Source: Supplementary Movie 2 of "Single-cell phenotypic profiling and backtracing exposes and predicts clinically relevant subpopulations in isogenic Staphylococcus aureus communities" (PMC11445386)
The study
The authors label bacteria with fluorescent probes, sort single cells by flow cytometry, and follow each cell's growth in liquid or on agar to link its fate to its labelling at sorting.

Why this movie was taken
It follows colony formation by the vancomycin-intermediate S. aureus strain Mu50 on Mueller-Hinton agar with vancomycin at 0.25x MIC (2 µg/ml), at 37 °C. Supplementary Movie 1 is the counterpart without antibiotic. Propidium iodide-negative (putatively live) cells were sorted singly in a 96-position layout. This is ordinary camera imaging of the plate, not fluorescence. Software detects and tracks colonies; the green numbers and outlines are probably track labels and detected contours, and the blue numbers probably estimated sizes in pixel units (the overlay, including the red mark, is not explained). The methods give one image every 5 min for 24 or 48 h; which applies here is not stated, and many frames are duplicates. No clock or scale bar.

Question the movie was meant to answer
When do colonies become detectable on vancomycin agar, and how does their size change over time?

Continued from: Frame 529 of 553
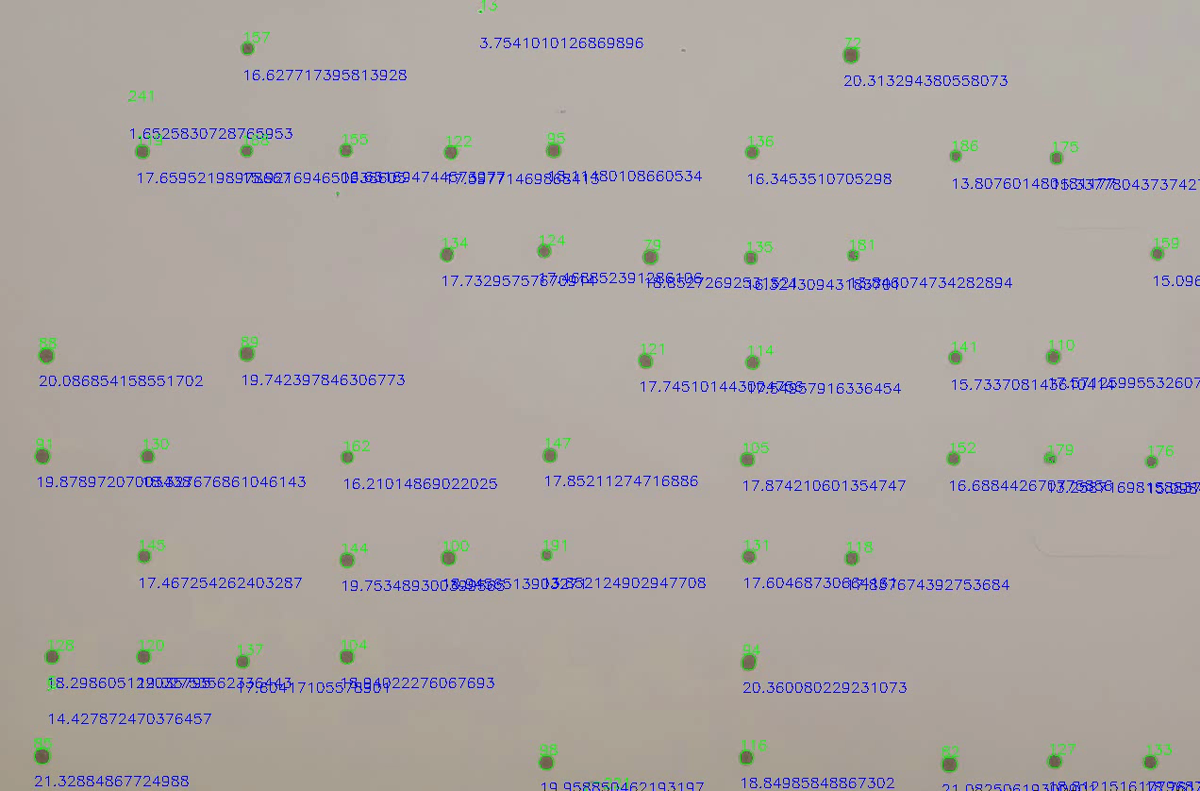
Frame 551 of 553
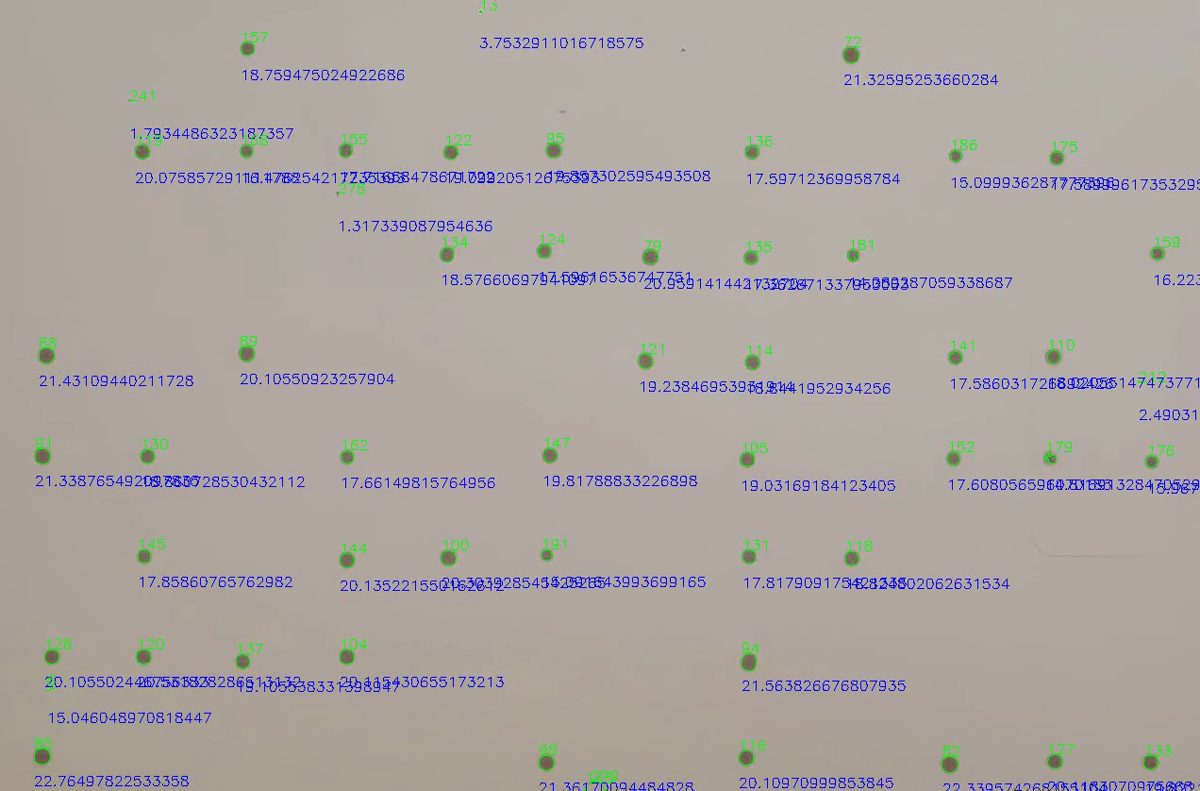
Dividing Mu50 cells are still widening most colonies as the movie nears its end, so neither vancomycin nor local depletion has brought a common stop. Over at most about 110 min, colonies go from 16.6 to 18.8, 17.7 to 20.1 and 13.8 to 15.1, and the largest from 21.3 to 22.8. The pace has eased slightly, though: since about frame 500 the typical colony widens roughly a tenth more slowly than over the preceding 50 frames, in small and large colonies alike. The antibiotic-free plate eases over the same frames, so shared ageing of the plates, such as nutrient use or drying, is likelier than growing drug stress.

A few barely gain, from 19.7 to 20.1 and 17.5 to 17.6, but many readings cluster near 15.1, 17.6 and 20.1, and one held at 15.1 before reaching 16.2. The faint colony fragments again, then recovers to about 14.5, so it is growing.

No new founder emerges, leaving 47 labelled lattice colonies. The antibiotic-free plate filled all 96, so failed delivery probably does not explain most of the 49 gaps; many propidium iodide-negative founders probably never formed a colony under vancomycin, although one plate of each kind cannot prove it.

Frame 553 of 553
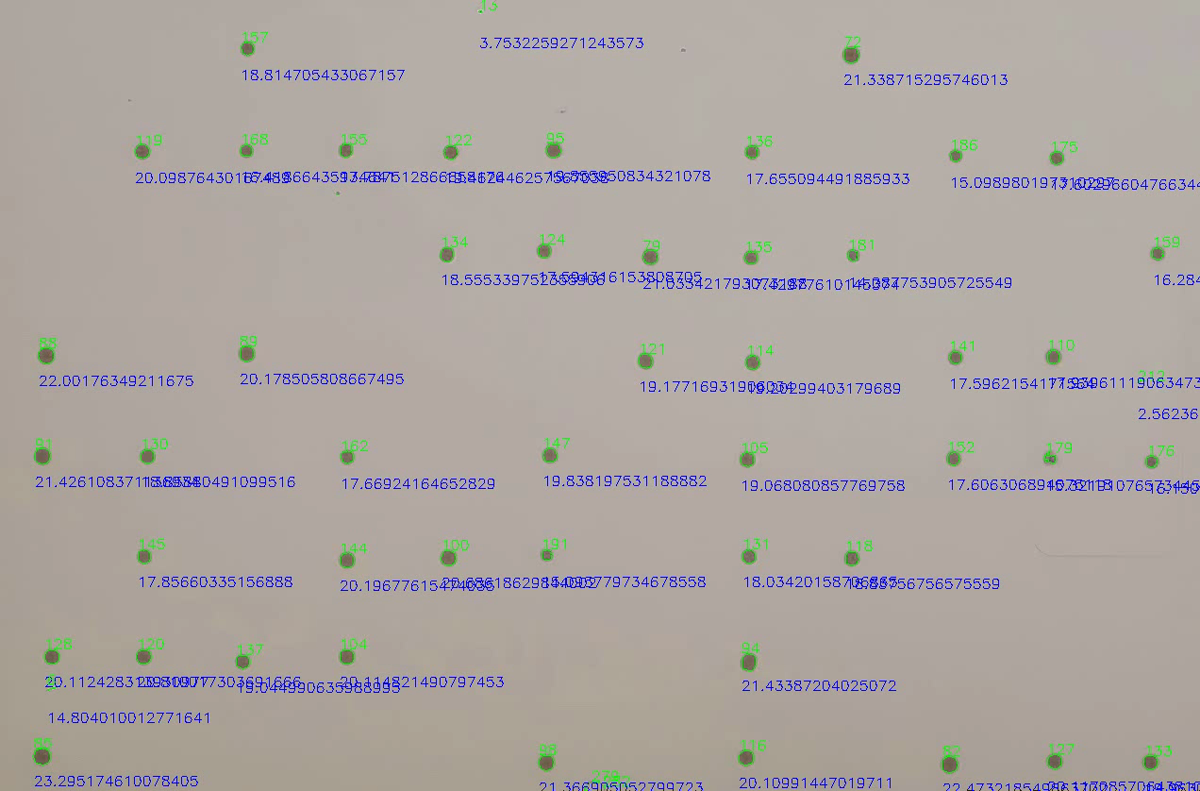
The Mu50 colonies do not visibly change over at most about 10 min, less than one division even for unstressed S. aureus. Most readings move by under 0.1. Two large colonies rise from 21.4 to 22.0 and 22.8 to 23.3, faster than their recent pace, so this is probably smoothed pixel steps rather than a burst of growth. Two off-lattice labels vanish.

The movie ends with colonies at about 14 to 23 and no shared plateau. If these are diameters and mound shape held, each has doubled in volume roughly 5.5 to 7.5 times since first registering near 4. The late-labelled lineages remain the smallest and the early ones the largest, so founders probably differed mainly in lag or early division, while later margins advanced at similar rates. These founders' descendants sustained growth at 0.25x MIC, probably because enough septal wall synthesis escaped vancomycin. The antibiotic-free plate ends with all 96 sites filled and typical colonies about 1.4 times as wide, so the drug's cost shows as later, fewer and therefore smaller colonies. Whether the empty sites hold dead, arrested or very late founders remains unresolved.

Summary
Mu50 colonies on sub-MIC vancomycin emerged late, at staggered times and at only about half the sites, then widened to the end of the movie. Times assume 5 min per frame.

Single propidium iodide-negative founders first had to leave lag and divide many times out of sight. The first colony became visible at about frame 193 (16 h) and was labelled by 205. Half of the 47 were labelled by about frame 267 (22 h), 36 by frame 283, and the last two near 332 (28 h). No later newcomer appeared.

Dividing cells then pushed the edges outward to sizes of about 14 to 23 by frame 553 (46 h), with only a slight common easing after frame 500. Wall synthesis therefore sufficed for sustained division, probably because Mu50's constitutively thick wall, known from other work (PMC4879404), slows vancomycin on its way to the membrane.

The antibiotic-free plate filled all 96 sites, with labels from frame 128 to 177, median 146 (12 h). With vancomycin, the median founder registered about 120 frames (10 h) later, and the middle half were spread over about 30 frames instead of 10. Final colonies were typically 1.4 times as wide without drug.

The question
Largely answered in frames. Frames 206, 227, 283 and 337 bracket detection. Frames 283, 401, 495 and 553 show the size course: the largest colony goes from 5.1 to 13.7, 19.7 and 23.3, and a smaller one from 3.6 to 8.8, 14.3 and 17.9.

Absolute time is inferred, as there is no clock. Mu50 doubles in about 37 min without drug in broth (PMC4879404), so roughly twenty doublings take about 12 h, matching the antibiotic-free plate at 5 min per frame; a 24 h run would need about 19 min. Readings scale linearly with measured width but have no physical unit, and pixel steps, smoothing and relabelling blur single values. The comparison rests on one plate per condition and assumes the same frame interval and detection threshold.

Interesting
Vancomycin's cost falls mainly before colonies are visible. Detection takes nearly twice as long, yet once labelled, colonies widen only about 10 to 20% more slowly than antibiotic-free ones of the same age. A long or failed start, rather than uniformly slow division, would explain both this and the 49 empty sites. Confidence is moderate. Microscopy from the first cell, with and without vancomycin, and re-plating or staining empty sites would test it.

Late-emerging lineages stay smallest (rank correlation -0.84 between label time and final size) although later widening does not depend on size. The edge pace is nearly constant: the largest gains about 0.07, then 0.06 and 0.06 units per frame. I am confident of the pattern, less of the cause: in E. coli such linear spreading was traced to mechanics at the rim rather than nutrient gradients (PMC12106844). A growth reporter imaged across sections would test it here.

Colonies in the outer rows and columns end slightly larger (about 8% here, 2% without drug) but emerge no earlier. Neighbour competition or agar thickness could contribute, and the effect is not unique to the drug. Confidence is moderate that it exists, low about why. Randomised sort positions and varied spacing would test it.

